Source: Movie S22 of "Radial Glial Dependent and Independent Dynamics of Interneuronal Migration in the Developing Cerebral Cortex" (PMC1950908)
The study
The authors live-image interneurons, which arise in the ganglionic eminence and enter the developing cerebral wall, in slices of embryonic mouse cortex and in living embryos. They examine how these cells move in different layers and in relation to radial glia.

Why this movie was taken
It is part of the description of interneuron behaviour in the ventricular zone (VZ), the layer bordering the ventricle. The slices are vibratome-cut embryonic day 16 cortex from Dlx5/6-cre-IRES-EGFP mice, in which only interneurons generated in the ganglionic eminence express EGFP (green). No red radial glial label is evident in the frames seen. Single panel: VZ labelled at left, ventricle at the bottom; a yellow arrowhead in the first frame marks a cell of interest. Confocal time-lapse, 43 frames over 3.5 h (about 5 min per frame if evenly spaced; interval not stated). No clock or scale bar in the frames seen.

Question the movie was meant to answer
How do interneurons in the ventricular zone, including the marked cell, move over time, and what do their processes do?

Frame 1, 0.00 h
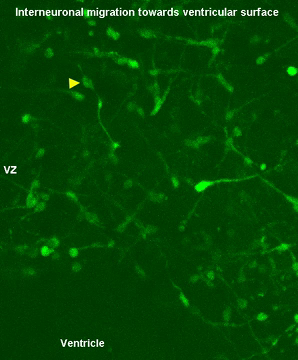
Interneurons born in the ganglionic eminence have entered the ventricular zone, the germinal layer lining the ventricle, and are spread among cells that this movie leaves unlabelled. EGFP under Dlx5/6 control fills only these immigrants, so the dark tissue between them is not empty: at embryonic day 16 it should be packed with radial glial progenitors and their newborn progeny.

In other work, such interneurons move in steps. A leading process explores and often branches, a swelling containing the centrosome and Golgi advances into it, and actomyosin and microtubule forces then bring the nucleus forward. Some cells dive toward the ventricle before returning to the cortical plate, possibly to collect positional cues there. The movie asks whether cells here make that approach, and how their processes steer them.

The marked cell looks set up for it: its soma extends a long, thin process toward the ventricle, with a swelling along it and a bright ending near another labelled cell. The swelling may be a pre-nuclear dilation, though one frame cannot prove that. Its neighbours are not uniformly aligned; some lie parallel to the ventricle, others obliquely or radially, and several somata already sit near the ventricular border. Direction of travel remains unknown until the cells move.

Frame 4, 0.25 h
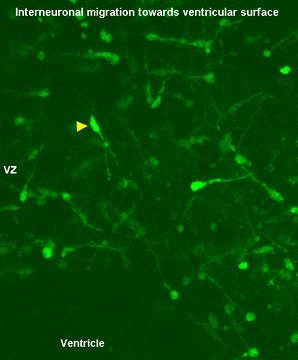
The marked interneuron is migrating toward the ventricle, and it moves in steps. Its soma first draws up into the swelling ahead of it, barely advances over the next interval, then makes its longest move and ends as a compact, elongated body close behind a fork. A merger of soma with swelling fits nuclear translocation into a pre-nuclear dilation, probably driven by actomyosin squeezing behind the nucleus and microtubules pulling in front, though neither is labelled here.

What I earlier read as the ending of the leading process is now the fork. It stays nearly fixed while two thin branches lengthen ventricle-ward beyond it, so the cell samples new paths before its nucleus arrives. Neither branch has clearly won. The soma's brightening probably reflects entry into focus.

Direction is cell-specific: a neighbour just beside the marked cell's starting point has moved off parallel to the ventricle, while the brightest interneuron has hardly moved despite its long process.

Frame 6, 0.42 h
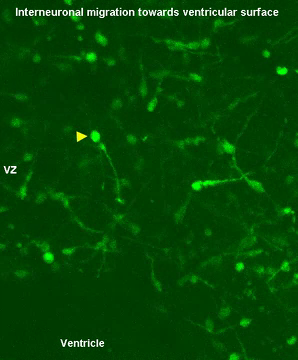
The marked interneuron has chosen a path: one branch of its leading process takes over and the other is lost. First the branch farther from the arrowhead lengthens while its sibling thins. Then the sibling fades, leaving only a faint speck along its former course, and the survivor reaches farther toward the ventricle with a small expanded tip, probably a growth cone. Retraction is the likely explanation, though part of the lost branch could have left the focal plane.

The soma advances modestly and rounds up behind a brighter swelling at the old fork. This suggests the cell is reloading for another nuclear step, with the centrosome and Golgi perhaps gathering there. Branch choice can thus set direction before the nucleus commits.

Traffic is not all ventricle-ward. An interneuron near the ventricular border moves away from it, following its own cortex-directed process. The brightest cell seems parked, but the tissue around it is sliding along the ventricle the other way, so its soma is really creeping along its process, by about a third of a soma length.

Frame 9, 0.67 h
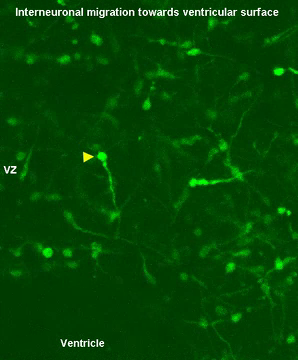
The marked interneuron completes the nuclear step it seemed to be loading for, then starts another. Its soma stretches and merges with the swelling, rounds up behind a new, smaller swelling with little net advance, then moves ventricle-ward again and closes on it. This repetition strengthens the nucleokinesis reading, with nuclear deformation probably reflecting the force moving it along the process.

The chosen branch grows first, reaching a labelled cell nearer the ventricle. There its tip becomes ambiguous: a faint thread continues ventricle-ward, but could belong to a neighbour. As the soma catches up, the stretch between soma and that contact site shortens.

Other interneurons use the same pause-and-jump rhythm on different headings. One beside the brightest cell's process tip shifts a little, then jumps away from the ventricle, while another farther from the ventricle jumps parallel to it along its own process. The stepping machinery thus seems shared, with heading set by each cell's leading process. The brightest cell's soma only creeps relative to the sliding tissue, by about a quarter of its length.

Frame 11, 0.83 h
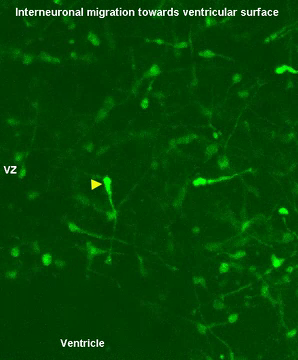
The marked interneuron completes another nuclear step while its leading process grows on toward the ventricle. The soma fuses with the swelling seen earlier and makes its larger move first, stretched into an oval. It then advances less and becomes club-shaped, its wide rear tapering into the process, which may be the next dilation forming.

The faint thread beyond the contacted neighbour now looks like this cell's own process. It stays in line with the shaft and lengthens over both intervals, ending in a small bulb, probably a growth cone, that passes another interneuron's process. The neighbour barely moves, so it is probably passed rather than being a target. Tip and soma advance by similar amounts, so the cell keeps its reach while pulling its nucleus forward.

An interneuron beside the brightest cell's process jumps away from the ventricle, then rounds up. Its departure reveals the brightest cell's own process tip, and that cell's soma edges toward it by about half a soma length, faster than its earlier creep.

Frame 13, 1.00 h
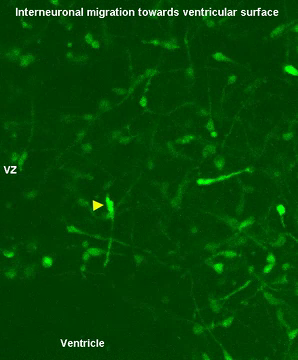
The marked interneuron keeps hauling its nucleus toward the ventricle, but now its leading process stops outpacing the soma. The tip first extends as the soma contracts into a compact oval and makes its larger advance. The tip then pulls back slightly while the soma moves less and stretches, drawn-out at the rear, up to the labelled body at the contact site. Soma-to-tip distance therefore shrinks. The tip loses its bulb as the distal shaft brightens and thickens, probably a growth cone collapsing or pausing, though a change in focal plane could contribute. Advance and partial withdrawal suggest continued probing. The body at the contact site overlaps the soma in projection, but it keeps its own curved tail and a faint thread leading obliquely cortex-ward, neither in line with the marked process. It is therefore probably a separate interneuron pointed the other way, not a dilation of this cell.

The brightest cell rounds, then slims into a thickened process while its tip holds: probably cytoplasm moving forward, with the soma's rear gaining about half a soma length. Two interneurons farther from the ventricle advance roughly parallel to it, so headings remain mixed.

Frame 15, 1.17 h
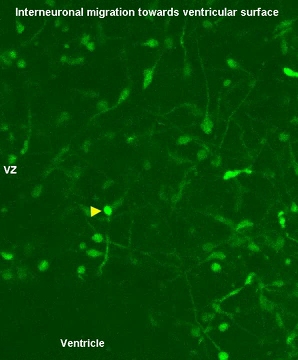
The marked interneuron and the neighbour at its contact site pass each other in opposite directions. As the marked soma rounds up with little net advance, a labelled body emerges on its cortical side along the oblique thread that the neighbour was already extending. The neighbour has therefore probably migrated cortex-ward past the marked soma; it was a separate cell, not a dilation. Contact cannot be proved, because the two could lie at different depths. Meanwhile the marked cell's leading process barely changes, then extends toward the ventricle with a slight bend, so the earlier withdrawal was a pause, not a lasting collapse.

The brightest interneuron ends its slow creep with a nuclear jump. Its rear first advances as the process base thickens, then surges by nearly two soma lengths while the tip holds, leaving a short, swollen cell. Thickening before the jump suggests that cytoplasm entered first and the nucleus followed, probably driven by rear actomyosin contraction with the tip as anchor.

Another interneuron slides along its own process toward the marked cell's shaft, and that process already crosses to the shaft's other side. Farther from the ventricle, two cells also pass in opposite directions, so no single cue appears to set every heading.

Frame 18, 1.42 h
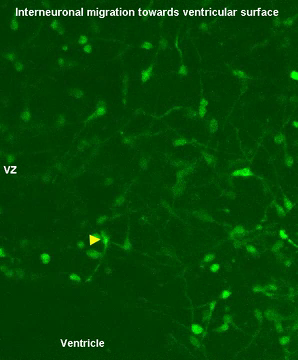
The marked interneuron makes another large nuclear step as its leading process turns near the ventricular border. Its soma edges forward, jumps along the shaft, then stops. The tip advances little ventricle-ward and instead swings sideways, ending close to another interneuron, so soma-to-tip distance shrinks. The turn could be a response to the border or to that neighbour; this movie cannot separate them. The soma becomes slender and dimmer, perhaps nuclear squeezing, perhaps partial loss of focus.

The interneuron that slid up to the marked shaft now waits beside the marked soma, and the thread on the far side is in line with its leading process, so it probably reaches across the marked cell. At the thread's other end, a separate interneuron climbs cortex-ward along its own straight process.

Elsewhere, one interneuron contracts along its long process toward the ventricle and rounds up, while another near the border travels steadily the opposite way along a cortex-directed process. Deeper in the tissue, a third also jumps cortex-ward, then pauses with a two-lobed body, consistent with soma and dilation separating again. The brightest cell advances only slightly after its jump.

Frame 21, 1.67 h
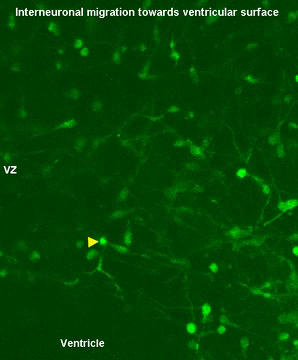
The marked interneuron pauses its nucleus and rebuilds its steering apparatus near the ventricular border. Its soma hardly advances while shrinking to a bright, compact ball. Meanwhile the leading process forks partway along its shaft: a new branch appears on the side opposite the earlier turn and grows obliquely ventricle-ward, while the old tip pulls back slightly and thins. The sideways turn was therefore a probe, not a commitment. Its branch now seems to be losing, but both remain. The shaft next to the soma dims late, probably through thinning or focus, since it was continuous just before.

The interneuron waiting beside the marked soma disappears from that side at the last step, as a body with a tail tapering toward the marked soma appears on the other side, on the line of its process. It has probably jumped across the marked cell's path in one move, ending close to the cortex-directed neighbour, which also advances. So the marked cell's pause is not a local halt in traffic.

The brightest cell also rounds up without advancing. The swelling along its process is probably another interneuron, because it starts well separated and travels toward the soma, opposite to the direction expected of a dilation. Nearer the border, one cell jumps ventricle-ward, then slows. Pausing and stepping thus remain unsynchronised between cells.

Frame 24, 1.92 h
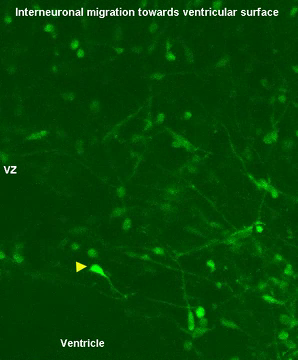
The marked interneuron commits to its newer branch by pulling its nucleus through the fork. At first the rear soma dims without moving, while the fork brightens and swells and both branches persist. The soma then jumps to the fork, one of its longest single moves so far, becoming triangular as the older branch thins to a trace, and finally advances a little and tapers into the surviving branch. Cytoplasm probably loaded the fork before actomyosin drove the nucleus forward. The tip extends early, then holds through the jump and ends with tiny side twigs, suggesting anchorage followed by renewed probing.

The brightest cell loses its round form and stretches along its process just as the interneuron coming the other way along it draws alongside. The two overlap, and a third cell closes in behind them, so which body is which can no longer be told; a jump by the brightest cell is possible but not shown. Another interneuron slides along its process, then rounds up behind a small terminal fork.

At the ventricular border, a rounded interneuron pauses before lengthening into a thickened cortex-directed process. This looks like the start of a departure, though its nucleus has barely left.

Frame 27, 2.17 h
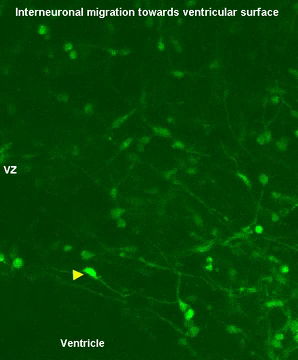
The marked interneuron holds its nucleus in place and rebuilds its leading process. Its soma contracts early from a tapered teardrop into a compact dome, then stays put relative to its neighbours, while the process straightens, thins and lengthens modestly. Beyond the former twigs it now bends nearly parallel to the ventricle, suggesting that the cell is testing a course along the border rather than driving straight into it. A second faint thread crosses there, so its twigs are hard to assign.

The departure I suspected at the border is now real. The elongated interneuron first barely moves, then draws up its rear and travels cortex-ward along its process, shortening into a triangle. Its round neighbour stretches toward it but advances little.

Deeper in the tissue, an apparently single irregular body separates into two interneurons. One shifts early along a cortex-directed process; the other barely moves, and its process points the opposite way, so they probably overlapped by chance rather than travelling together. Another cell slides its bulk obliquely ventricle-ward along a process whose tip had explored ahead, leaving a thin tail, consistent with contraction from the rear.

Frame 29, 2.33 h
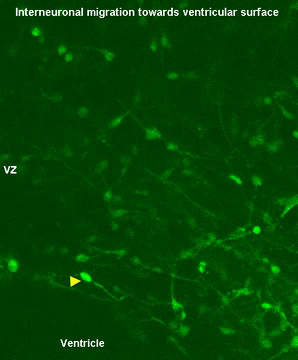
The marked interneuron prolongs its nuclear pause while its process changes at both ends. Measured against its neighbours, the soma barely advances as it changes from dome to smooth oval. The shaft beside it brightens and thickens, perhaps as cytoplasm loads for another step, although better focus could contribute. The tip first forms a bright bulb, then a small fork with one twig angled away from the ventricle. That fits renewed probing near the border, but the border-parallel thread beyond is not convincingly its own.

Other interneurons keep stepping. Far from the ventricle, a two-lobed cell fuses its lobes, then rounds up near the former front lobe, fitting nuclear entry into a dilation, behind a process roughly parallel to the ventricle. Another continues obliquely ventricle-ward, moving more in the first interval than the second.

The border cell departing cortex-ward now gains only slightly on its process. Its round neighbour abruptly shrinks as a thin curved process between it and the border cell thickens, so its contents are probably being drawn forward around the border cell rather than simply leaving focus.

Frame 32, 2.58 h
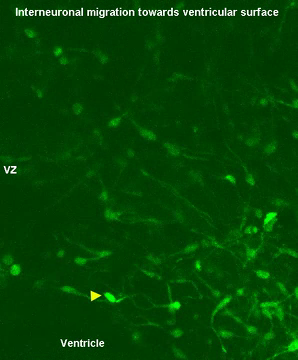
The marked interneuron ends its pause with a full nuclear step. Its soma first stretches into the thickened process base, then jumps as a teardrop, and finally slows as a compact oval beside the old fork. The fork barely moves, so the shaft is consumed as the nucleus arrives. This supports the loading I suspected, with the fork region probably anchoring traction. The remaining short process brightens and bends slightly away from the ventricle, a possible turn along the border.

A second interneuron slides in behind it along the border-parallel thread, so that thread probably belongs to this follower rather than to the marked cell.

Another interneuron, lying nearly parallel to the ventricle, first extends a curved process ventricle-ward, then draws its body around the bend: the process sets the new heading before the soma turns. Farther from the border, a bright newcomer rounds up behind a long ventricle-directed process, with a labelled body near its far end that may be a dilation or another cell. At the border, the round neighbour's mass sweeps along its arc onto the cortex-directed cell. They now form one compact body with two processes, one cortex-ward and one along the border toward the marked cell, as expected if two cells overlap.

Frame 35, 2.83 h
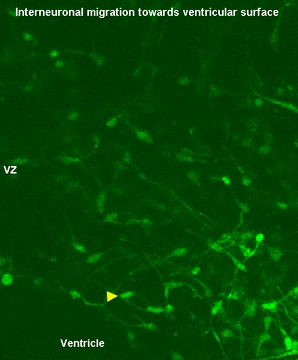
The marked interneuron turns its nucleus along the ventricular border, confirming the turn its process hinted at. Its soma first compacts with little advance, then makes two larger moves along the remaining process, reaching the former fork region as a dimmer oval tilted slightly away from the ventricle. Its process set the course before the nucleus followed; whether a border cue caused the turn cannot be told. No long process is clear ahead, so the next heading is open.

The follower advances less. Its process tip stays just ventricular to the place the marked soma has left, so it lies along the same border course without overtaking the marked cell.

At the border, the overlapping pair begins to separate. One body slides out along the process pointing toward the marked cell and is probably the former round neighbour; the other stays at the foot of the cortex-directed process. The bend of that process thickens, which could be cytoplasm loading or another cell arriving there.

Farther in, two interneurons slide past each other in opposite directions, overlapping briefly without stopping. A very bright cell steps ventricle-ward, becoming transiently two-lobed, perhaps soma and dilation.

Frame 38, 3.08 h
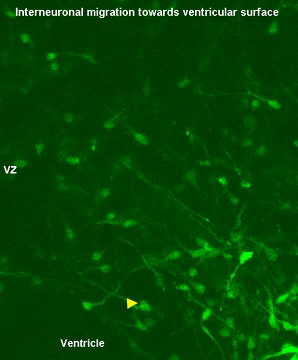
The very bright interneuron becomes much larger in a late move. Its round soma holds while a thin neck links it to a swelling ahead; then one angular body, about twice the former soma's area, lies between the two positions. A nucleus entering a dilation could produce this, but so could a second bright cell coming to overlap the first. Its ventricle-directed process lengthens early and changes less afterwards, so the tip may anchor the pull.

The border cell makes a clearer step cortex-ward, its soma advancing to a thickening on its straight process before stretching and dimming. The thick bend separates from it as another interneuron, with a ventricle-directed process.

The marked interneuron dims and continues along the border until it meets an oncoming neighbour. The bright body now at the arrowhead may include both, so its brightening and apparent ventricle-ward shift are not secure evidence of another nuclear step.

Behind it, the follower extends its process and bends it away from the ventricle, while its soma advances mainly in the middle of the interval. The process crosses that of the oncoming neighbour, and the crossing looks like a fork; true branching is not shown.

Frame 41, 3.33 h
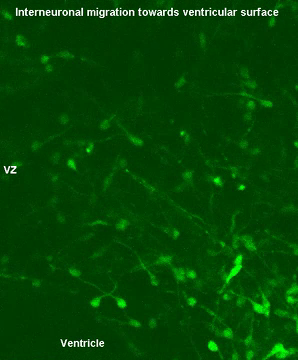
The very bright body shifts toward the ventricle late in this interval. It holds as a compact block while the leading process brightens and thickens, then surges into that process, becoming long and pinched between two lobes. The constriction could be a nucleus squeezed into a newly loaded dilation or the junction between two overlapping cells; the block's large size before it moved leaves both open, and no nucleus is labelled.

Near the border, the interneuron with the curved process also travels ventricle-ward, jumping early, then slowing and rounding up.

At the last marked position, a cell separates cleanly and moves back along the border, rounding up behind a process directed obliquely away from the ventricle. This is either the marked cell reversing or the oncoming neighbour emerging from their overlap. The neighbour is favoured, because it already extended this process before the overlap, and a dimmer body lingers briefly on the far side. The approaching follower advances and rounds up too, and the two cells' processes cross without either soma turning.

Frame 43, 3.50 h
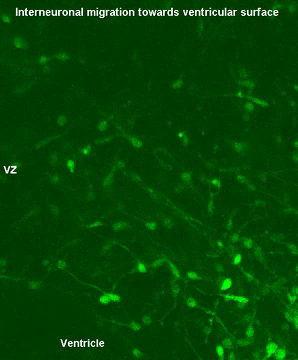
The very bright interneurons end the movie as two separate cells: the front body jumps ventricle-ward, then slows and rounds up, while the rear one holds as a compact oval with no visible bridge between them. The pinched shape before this was therefore probably the junction between two overlapping cells rather than one squeezed nucleus, which shows how easily crowding can imitate a nuclear step in projection.

Just beyond them, a border interneuron first compacts behind its process, then surges into it while the tip holds, becoming a thick rod, as expected if contraction at the rear drives the soma forward.

At the last marked position, the neighbour stretches into its process and slides onto the approaching follower. They overlap again, so the marked cell's final heading cannot be recovered. Nearby, another interneuron jumps cortex-ward along its own process, then rounds up. Migration to the ventricular border thus coexists with departure from it, and each visible step follows an existing process.

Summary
Interneurons from the ganglionic eminence cross the ventricular zone in saltatory steps: a leading process extends and branches, a swelling often forms ahead of the soma, and the soma then jumps into it. From other work, centrosome advance and actomyosin contraction probably drive these jumps (PMC4396449); neither is labelled here.

The marked cell moved ventricle-ward from 0 to 2.58 h. It formed a fork by 0.25 h and kept one branch by 0.42 h. It met a neighbour pointed the other way, which emerged on its cortical side by 1.17 h. After several nuclear steps, it paused and forked again at 1.67 h, then pulled its soma into the newer branch by 1.92 h. Another pause ended with a step at 2.58 h. By 2.83 h it had turned along the ventricular border, and from 3.08 h overlap with a neighbour hid its identity.

Meanwhile the brightest cell crept along its process for the first hour, by one to two soma lengths relative to the tissue, then jumped by 1.17 h; an oncoming cell hid its identity by 1.92 h. Other interneurons moved cortex-ward, ventricle-ward or parallel to the border, each with its own timing.

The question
The movie answers this partly. It clearly shows ventricle-directed migration: the marked soma comes progressively closer to the ventricle at 0, 0.83, 1.67 and 2.58 h. The slice itself slides, but mostly along the ventricle; its shift toward the ventricle is less than a tenth of the marked cell's travel in that direction. Headings along the ventricle are less secure unless judged against neighbouring cells, a test the marked cell's turn at 2.83 h passes. Its processes extend, branch, retract and bend before the soma follows (0.25–0.42, 1.67–1.92 and 2.33–2.83 h). Other interneurons near the border move cortex-ward (0.42, 2.17 and 3.08 h), so ventricle-ward travel is not universal. Contact with the ventricular surface is not established, because the surface is unlabelled. The marked cell's final heading, its cue and any role of radial glia remain unresolved.

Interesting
1. Branch choice precedes nuclear commitment. At the marked cell's forks of 0.25 and 1.67 h, one branch survived and the soma followed it. Forks may work as steering decisions, and other work links branch stabilisation to guidance cues (PMC4396449). I am fairly confident of the sequence, but not of causation; ablating one branch by laser and tracking the soma would test it.

2. Interneurons cross one another's paths without evident deflection. The marked cell passed a cortex-directed neighbour (1.00–1.17 h), and another probably crossed its path sideways while it paused (1.67 h); other pairs passed at 1.17 and 2.83 h. They may differ in receptors, age or migratory stage, rather than obey one shared cue. The opposing headings are clear, though true contact is uncertain in depth. Sparse labelling with volumetric tracking, followed by receptor staining of tracked cells, would test this.

3. The marked cell slows near the border, then speeds up again once it turns. It covered about twice as much ground from 0 to 0.83 h as in either of the next two such periods, mainly because of two long pauses (1.42–1.83 and 1.92–2.33 h). Between 2.67 and 2.92 h, moving along the border, it travelled at nearly its early pace. A border signal, a mechanical barrier or the time needed to choose a branch could explain this. Confidence is moderate for one cell and low for the cause; tracking many cells with the surface labelled, with and without disrupting it, would help.

